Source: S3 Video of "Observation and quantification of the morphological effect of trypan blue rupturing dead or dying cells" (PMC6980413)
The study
The authors examine how the viability dye trypan blue interacts with dead or dying immune cells, using bright field and fluorescence image cytometers, and compare it with the nuclear dye propidium iodide.

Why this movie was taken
To watch staining as it happens rather than only afterwards. Jurkat cells (human T lymphocyte line), kept at 4°C for 1 day so that some die naturally, fill a counting chamber with one of its two holes taped shut. About 10 µL of 0.4% trypan blue is placed on the open hole and diffuses slowly into the chamber. Trypan blue is excluded by cells with intact membranes and enters membrane-compromised cells, colouring them blue. Colour bright field, AutoM10, 10X objective; no fluorescence. Single field with a printed clock; a pink-red circle marks some cells, shown enlarged in the oval at right. The circle is at different positions in the first and last frames. About 10 min of real time is played in about 30 s. No scale bar.

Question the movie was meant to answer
Does the appearance of the cells change while trypan blue reaches them, and if so how, when and in which cells?

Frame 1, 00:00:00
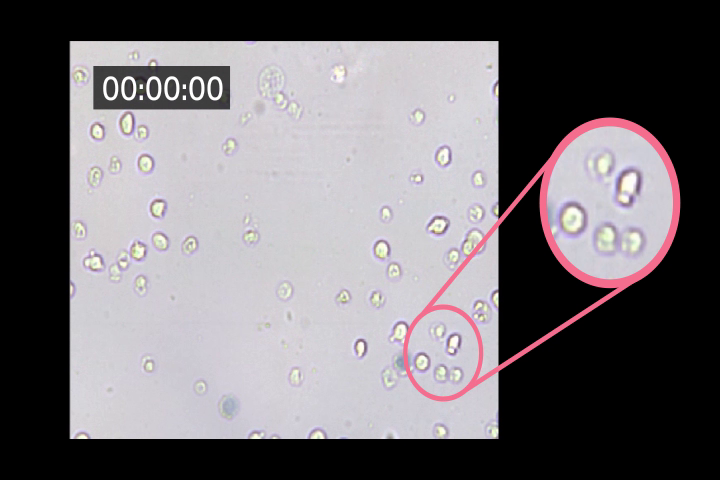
These are Jurkat T cells, some of which have been dying during a day at 4°C. An intact plasma membrane excludes trypan blue, a large dye carrying several negative charges. Once the membrane is breached, the dye enters and binds intracellular proteins, so a dead cell becomes bluer than its surroundings. The same breach lets water, ions and the cell's own proteins cross, so a dead cell may be mechanically fragile. With dye arriving slowly by diffusion, the experiment can ask whether dying cells merely take up colour or also change physically as it reaches them.

At clock zero the population is already mixed. Most cells are unstained and refractile, but many are small, granular or irregular, as expected if some are dying; shape alone cannot say which membranes are intact. Among the circled cells, one is compact and very bright with a small attached lobe, possibly a bleb, one is round and smooth-edged, a touching pair looks granular, and another has its dense body off-centre within a faint outline. None is clearly blue. A diffuse blue body beside this group and a rounder one elsewhere suggest that dye has already reached part of the field and entered the first permeable cells, while most have yet to meet much of it.

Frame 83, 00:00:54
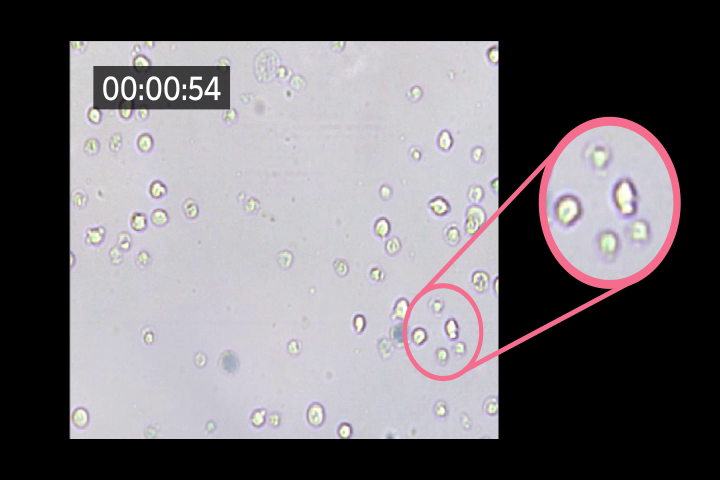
The dye has not yet changed most cells. The circled five remain unstained and none bursts, so either their membranes still exclude trypan blue or too little has reached them to show. The two blue bodies seen at the start look slightly darker, consistent with permeable cells still accumulating protein-bound dye, though both are diffuse and focus could contribute.

Fluid is moving through the chamber: the whole population drifts together, and the isolated blue cell travels farther than its neighbours, probably because it lies at a different height in the flow. Dye may therefore arrive partly by flow as well as diffusion. The touching pair separates by about 18 s, so these were loosely apposed cells rather than a dividing one. The smooth round cell gradually becomes more angular, and the pair look more compact. Early shrinkage is possible, but rolling or a focus shift would look similar. The lobed cell keeps its bright, refractile body.

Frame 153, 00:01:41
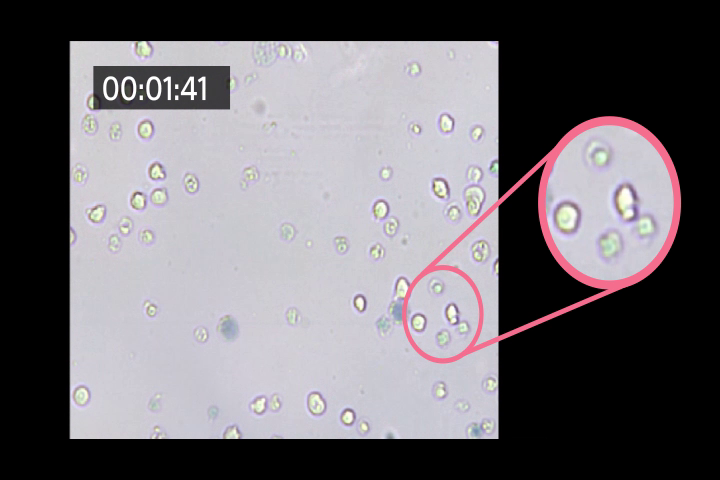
Trypan blue now seems to be reaching the more permeable members of the circled group, separating them from their intact neighbours. The three small cells shift gradually from about 01:17 towards a faint, cool tint, consistent with dye entering through leaky membranes and beginning to bind protein. The lower one also changes form: its compact bright centre gives way to a broader, granular, irregular body. Swelling or loss of contents through a failing membrane could do this, as could settling or a focus shift, so it is not yet a rupture.

The round and lobed cells beside them, in nearly the same dye, stay bright and refractile, which suggests that membrane state rather than dye supply alone decides who stains. The round cell has become smooth again, so its earlier angularity was probably rolling or focus rather than shrinkage. Drift continues, the isolated stained cell looks slightly darker, and no cell visibly bursts.

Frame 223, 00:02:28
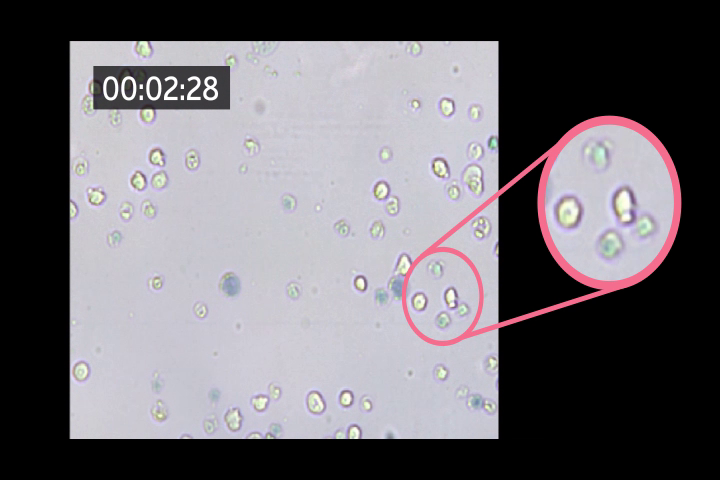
Trypan blue is now accumulating in the leaky cells rather than just tinting them. All three small circled cells deepen gradually, with no sudden jump. In the upper one, the bright refractile spot gives way to a stained, blurred centre, probably because dye is binding protein inside and absorbing light that the cell previously refracted. Dye also appears in the centres of scattered small cells elsewhere, so entry is not confined to one edge of the field. Central staining would fit binding in the nucleus or condensed cytoplasm, but this resolution cannot tell them apart.

The lower circled cell rounds up but does not regain its compact bright centre. Rolling may explain its irregular outline at 01:41, whereas the loss of the bright centre persists, as expected if dye is absorbing light there or the contents are becoming less refractile. The round and lobed neighbours remain bright and unstained, strengthening the case that their membranes still exclude dye. The isolated stained cell still drifts faster than the rest. No cell visibly ruptures: so far, uptake proceeds without bursting.

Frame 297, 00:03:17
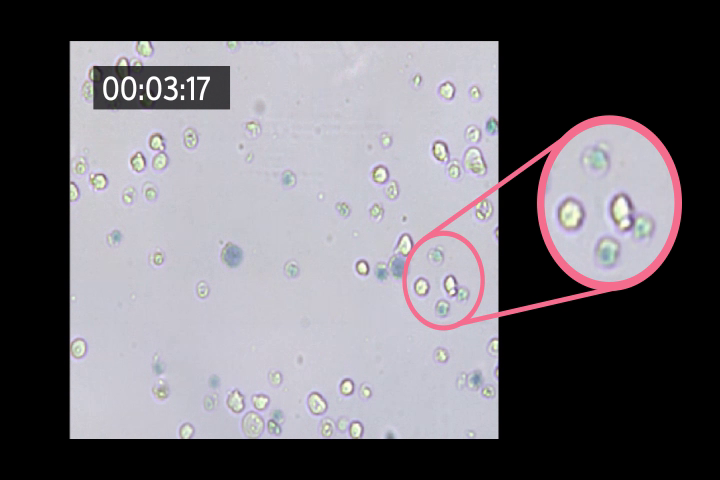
The leaky cells are loading trypan blue faster than in the previous interval, without an abrupt change of form. In the same three small circled cells the total dye signal rises by roughly half to three quarters between 02:28 and 03:17, as the fluid around them also turns bluer, so supply is probably still rising. The lower one gains most, its dye collecting into a darker centre inside a paler rim, and two small isolated cells elsewhere show a similar dark core. This suggests dye is being held on dense protein, perhaps in a condensed nucleus or shrunken cytoplasm, rather than simply filling the cell to the outside concentration.

The round and lobed cells still exclude dye after more than a minute beside stained neighbours. The round cell's outline becomes slightly angular again, as it did before and then reversed, so this is not evidence of damage.

Two stained forms now coexist: small cells with concentrated cores, and broad, weakly refractile blue bodies. The isolated broad body is still changing: it is darker than at the start and its stained area is about a third larger. The broad ones may be cells that have already lost their internal structure, but no cell has yet been seen changing from one form to the other, and none bursts here.

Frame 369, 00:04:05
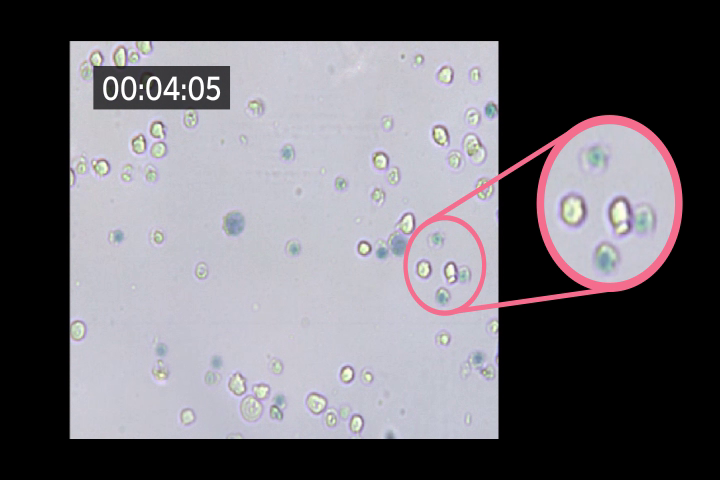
One of the leaky cells now begins to change physically as it stains. Beside the lobed cell, the smallest stained cell was compact at 03:17. From about 03:49 it broadens into a larger, paler oval with a softer edge, its dye spread out rather than cored. Swelling would fit: a membrane that passes dye also passes ions and water, while trapped protein draws water in. Its pale, spread stain resembles the broad blue bodies, so it may be an early step from the cored form to the diffuse one. Rolling or a focus shift could contribute, and no burst is seen.

The upper and lower circled cells instead keep concentrating dye in darker cores, as do several scattered small cells, so leaky cells are not all at the same stage. The round and lobed cells still exclude it. Near the field edge, a large unstained cell begins to roll: the granular body that lay at one end of it crosses to the other, and its smooth, pale part comes into view on the opposite side. That smooth dome was already there at 00:00, so it is an old bleb or a clear half of the cell being turned into view, not a new one.

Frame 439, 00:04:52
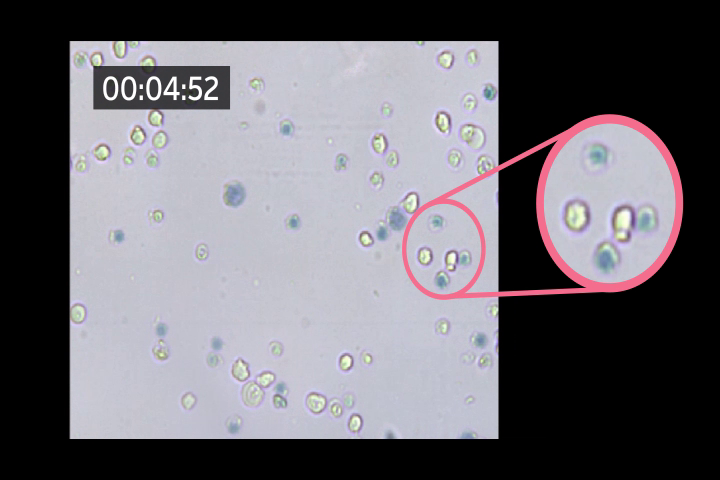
The leaky cells are still concentrating trypan blue, and the one that broadened beside the lobed cell now joins them. It keeps its enlarged, paler outline but gradually gains a darker centre, so dye is probably binding dense internal material, perhaps the nucleus, inside a swollen or thinned cytoplasm. This weakens my earlier suggestion that it was passing from a cored to a diffuse form. The upper and lower circled cells also deepen slightly, while the round and lobed cells still exclude dye.

The large unstained cell near the field edge finishes rolling, and its smooth, pale dome now lies fully beside the granular body instead of behind it. The dome looks much bigger for that reason: the outline of the whole cell is only about a tenth larger than before the roll, which the new viewing angle could account for, so inflation is not shown. The dome takes no visible stain, so its membrane probably still excludes dye. No cell visibly bursts.

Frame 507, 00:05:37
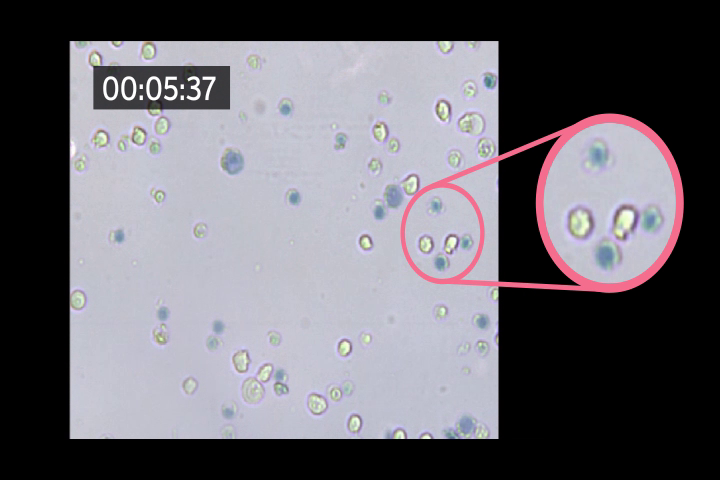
Trypan blue continues to concentrate inside the same three leaky cells, and the cell beside the lobed one now resembles the other two. Its pale oval gradually gives way to a smaller, darker core with a faint granular rim. The cell also looks more compact, so its earlier broadening was probably at least partly rolling or focus rather than sustained swelling. The upper and lower circled cells' cores sharpen too, as do those of several scattered small cells, consistent with continued dye binding to dense nuclear or condensed protein. Fading rims could mean that cytoplasm is thinning, but loss of contents is not visible.

The round and lobed cells still exclude dye; the lobed cell tilts, making its lobe less distinct. Near the field edge, the large cell keeps its smooth, unstained dome beside the granular body at almost the same size, so the dome is a stable feature over this interval and its membrane probably still holds. The broad stained bodies persist without gaining compact cores, so the two forms remain distinct. No cell visibly bursts.

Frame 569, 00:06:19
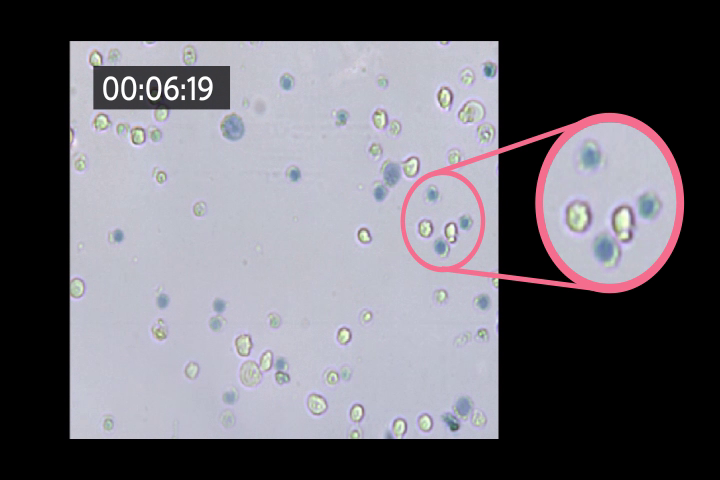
The stained material in the leaky cells starts to widen as trypan blue goes on accumulating. The dye core grows by about an eighth in the upper and lower circled cells and by more than a third in the one beside the lobed cell, which also darkens a little; the other two barely darken. So dye is now spreading outward from the dense centre, or the stained material itself is swelling, rather than only deepening in place. That third cell also moves a little away from its lobed neighbour, so they were not firmly attached. Elsewhere, a small, faintly tinted cell below a stained one becomes clearly bluer. Its later staining could reflect a smaller membrane leak, a more recent breach or slower dye supply.

The round and lobed cells remain refractile and unstained. The lobe becomes distinct again, confirming that its earlier loss of clarity was tilt rather than retraction. Near the field edge, the large cell's smooth dome keeps about the same size and takes no visible stain. The broad stained bodies stay diffuse, and no cell visibly bursts.

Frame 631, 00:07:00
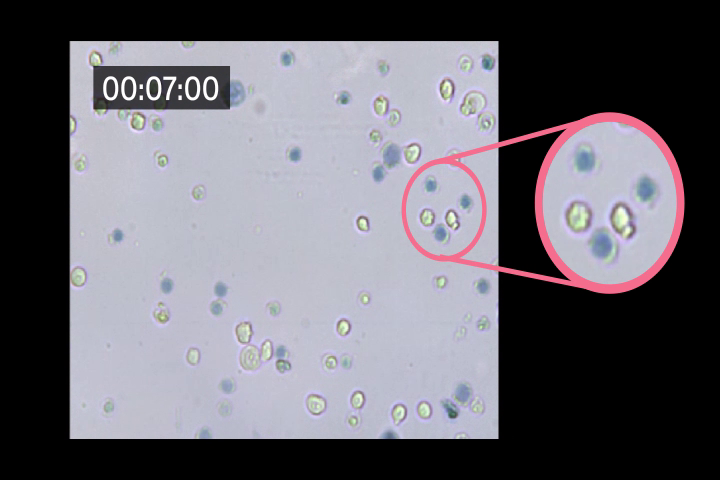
The leaky cells are slowly losing what remains of their refractile cytoplasm while trypan blue fills more of the body. The stained area grows by about a tenth in all three circled leaky cells without becoming much darker. In the cell beside the lobed one, the pale granular rim gives way to a more evenly stained disc. In the lower cell, the pale crescent beside the core thins from about 06:45, and by 07:00 the stained area is broader and softer-edged. Dye may be spreading into the remaining cytoplasm, soluble protein may be leaking out and lowering its refractive index, or the contents may be swelling. Tilt could alter one cell's crescent, but it would not widen all three together.

The round and lobed cells, sharing the same fluid, stay bright and unstained; the lobe merely swings to one side as its cell rolls, so a general focus change is unlikely. The large cell near the field edge keeps its smooth dome at the same size and still shows no dye, so its boundary appears to be holding. No cell visibly bursts: the stained cells are changing gradually.

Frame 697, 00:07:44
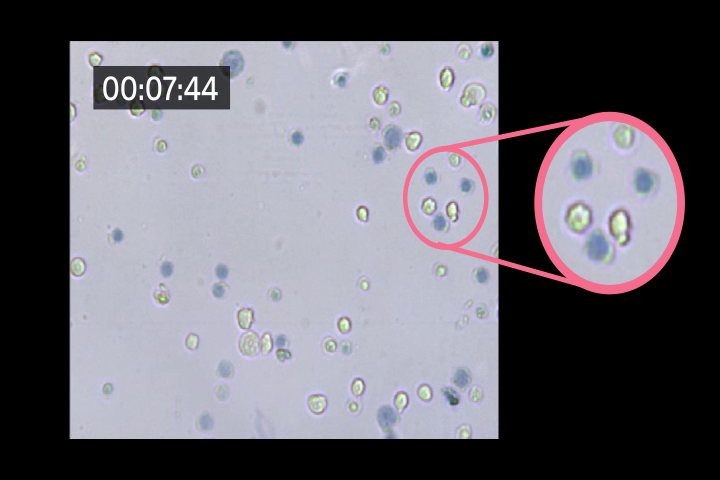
The leaky cells keep broadening and softening. Over this interval the stained area grows by about 16% in the lower circled cell and in the one beside the lobed cell, and by about 9% in the upper one, while the lower cell's stain becomes clearly paler at its centre. More area with less density fits stained contents that are swelling or dispersing, with dye supply a weaker explanation because extra dye alone would darken them. Pale material still borders the lower cell and the one beside the lobed cell, so some refractile cytoplasm remains. The round and lobed neighbours still exclude dye, and the large unstained dome near the field edge holds its size.

Elsewhere, a small stained cell toward the upper part of the field looks different by 07:44: its dark core now sits in a bright, pale surround. This could be a membrane lifting from shrunken contents as water enters, or material leaving through a breach, but a focus change is also possible and later frames must show whether it persists. Broad stained material has drifted in at the lower edge, so its presence alone is not evidence of a new conversion; one cell there still has a bright, pale rim along one side.

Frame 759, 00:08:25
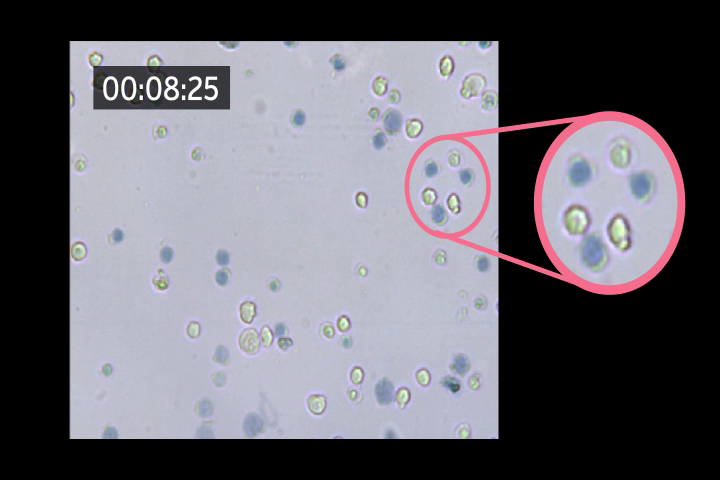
All three circled leaky cells are losing their compact cores together. By 08:25 their stained bodies are 14-21% larger in area than at 07:44 and a little paler, with softer edges; the lower cell is broadest, with a pale crescent still along one side. Most of the scattered small stained cells broaden too. Leaky cells slowly taking up water would spread bound dye through a larger volume in this way, and breakdown of the dense core would add to it. Tilt or focus cannot easily explain a change shared by several stained cells while the round and lobed neighbours keep bright, sharp outlines and still exclude dye.

A stained cell that entered at the lower edge with a bright rim on one side is also spreading: its stain grows broader and paler and the rim fades, so a stained cell is now being seen to turn into the broad, diffuse form. The bright surround of the stained cell higher in the field fades from about 08:05, so it was probably focus or a transient halo rather than a lifted membrane. The large dome near the field edge remains unstained. Another broad stained body drifts in already diffuse. No sudden burst is seen.

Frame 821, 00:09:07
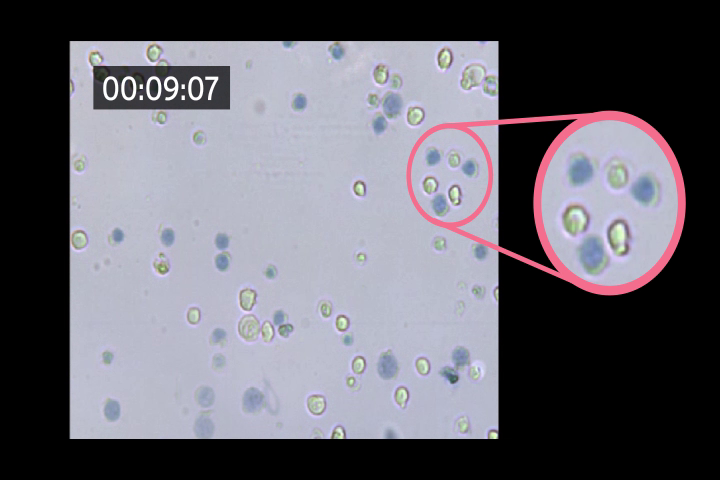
The leaky cells go on spreading and paling rather than holding still. The upper circled cell's stained area grows by about 15% and those of the other two by 6-8%, while their stain becomes less dense, especially in the lower cell, which stays the broadest and keeps its pale crescent. This continues the pattern of the last minutes and fits slow swelling with breakdown of the dense stained core. The round and lobed cells still exclude dye. A small pale cell now lying among the group takes no visible stain; it has stayed almost in place while the group drifted up to it, so it may be touching the chamber surface.

The stained cell that came in at the lower edge with a bright rim is now a broad, pale body with most of that rim gone, so at least one broad body arose gradually from a more concentrated stained cell. Near the dark, irregular stained clump, a small unstained cell gains a bright, pale patch from about 09:00. This could be a new bleb or an optical halo, so it needs to persist before meaning much. The large dome near the field edge remains unstained and unbroken. No sudden burst is visible.

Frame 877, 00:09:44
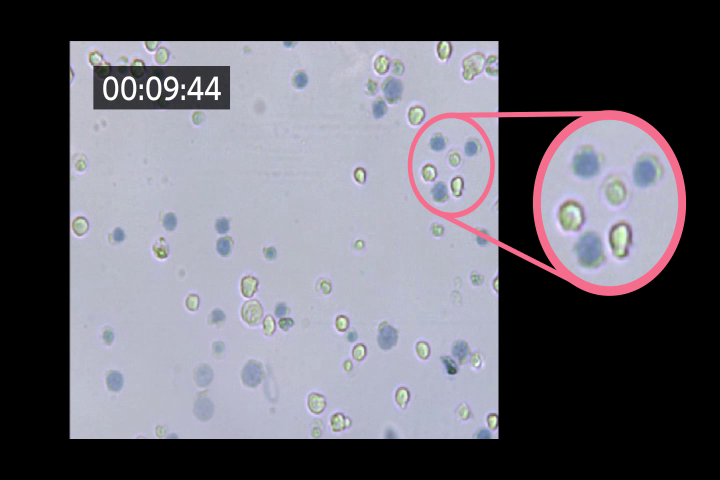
The leaky cells are still giving way slowly. The upper circled cell and the one beside the lobed cell each spread by about another tenth, into broad, soft, evenly stained discs. The lower one has nearly stopped spreading, rounding up with a thin pale rim in place of one crescent; it is now pale and wide enough to resemble the broad stained bodies. The round and lobed neighbours still exclude dye, which supports intact membranes rather than a shortage of dye.

The spreading cell at the lower edge is now a pale, diffuse body about half as large again as it was near 07:48, which shows one way the broad bodies can form: by gradual spreading, without a sudden burst. Others may have formed before they entered view.

Near the field edge, the large domed cell becomes more angular from about 09:25 as another cell comes alongside. Its overall outline does not shrink, so rolling or contact is more likely than deflation; it remains unstained. The pale patch near the dark clump is fading by 09:44, so it was probably a transient halo rather than a lasting bleb. A faint, unstained loop lies beside a broad stained body. It could be shed membrane, but its release is not seen.

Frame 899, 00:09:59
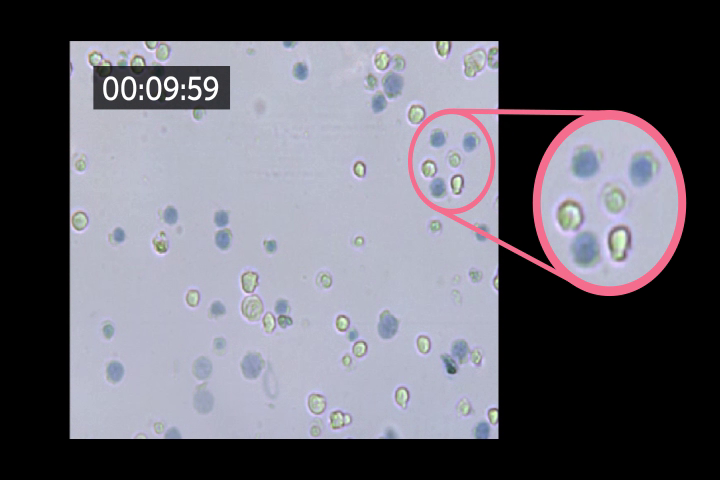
The dying cells end as broad, soft, fairly even discs, with no clear further change in these last seconds. Trypan blue stays in the three leaky circled cells, whose compact dark cores have been lost. The pale edges beside two of them shift slightly, within the range of rolling. The round and lobed cells and the small pale one between them still exclude dye in the same fluid, so membrane state continues to separate them. The large domed cell keeps its angular, unstained outline, and the faint loop stays beside its broad stained body, so its origin remains unresolved.

My emphasis on staining "without bursting" needs qualifying: over ten minutes the leaky cells went from refractile to soft-edged bodies, while intact neighbours kept crisp, bright rims. Absorption by the dye dims refractility, but it cannot explain why the stained area kept growing as the stain became paler. That fits slow swelling, membrane breakdown and probably protein leakage, a quiet rupture rather than a sudden one. Without a dye-free control in this field, the movie alone cannot say whether trypan blue caused the damage or revealed it.

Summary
Intact Jurkat membranes exclude trypan blue, while breached ones let it in to bind protein (PMC11352400). At 00:00 the circled cells are unstained, though two broad stained bodies already lie nearby. As dye arrives by diffusion and drift, three small circled cells tint from about 01:17, without a sudden jump, and load faster after 02:28. By 05:37 dye sits in dark, compact cores beside pale granular material, probably condensed nucleus or cytoplasm.

A second phase then follows. From 05:37 to 09:44 the stained area of the three circled cells grows about 1.8- to 2.3-fold, while its peak density, highest around 05:30-07:00, falls by 15-23%. Six other small stained cells that could be followed broaden too, 1.4- to 3-fold. More area at lower density means that the stained material spreads, which fits slow swelling, breakdown of internal structure and probably protein leakage. A stained cell with a bright rim that enters at the lower edge also turns gradually into a broad, pale body by 09:44. The round and lobed neighbours stay refractile and unstained to 09:59, so membrane state, not dye supply, separates the cells.

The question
Yes, appearance changes, and mainly in the cells that stain. They go from small and granular (00:00), to tinted (from 01:17), to dark-cored (05:37), to broad, soft, nearly uniform discs (08:25 and 09:59). Round and lobed cells in the same fluid keep bright, sharp edges, which argues against a general focus change. Gradual rupture of already leaky membranes is my best reading, but no tear or outflow is seen, and blue colour alone shows permeability, not lysis (PMC3167804).

The study's companion movies help with cause. Over 10 min with propidium iodide, granular cells stay granular. Heat-killed cells darken in trypan blue with little change in outline, so staining alone does not produce the broad form. With faster dye contact, cells become diffuse within seconds. This supports trypan blue promoting the change in fragile cells, but these are different fields, and the bright field propidium iodide view does not show which cells were permeable.

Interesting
1. Neighbours stain at different times. A small cell below a stained one is still faint at 05:37 but clearly stained by 08:25. Leak size or time of breach may differ; moderately sure. Test: add propidium iodide and a small permeant tracer, and time each cell's entry.

2. The large cell near the field edge has a smooth, unstained dome from 00:00. It rolls between about 03:40 and 04:35, which makes the dome seem to inflate, and turns angular after 09:25 as another cell comes alongside. The dome may be an old bleb whose membrane still excludes dye; low confidence about what it is. Test: membrane and actin labels with depth sectioning.

3. Dye fills a compact, off-centre core first and spreads outward later, as the granular crescent shrinks. Dye may bind the nucleus first, which then swells and loosens while cytoplasm disperses; low confidence, since tilt could contribute to the crescent. Test: Hoechst plus a cytoplasmic protein label at high magnification, comparing trypan blue with dye-free buffer. In other cells, swelling activates the membrane-rupturing protein NINJ1 (PMC10657445), so NINJ1 knockout would ask whether the rupture is active or passive.

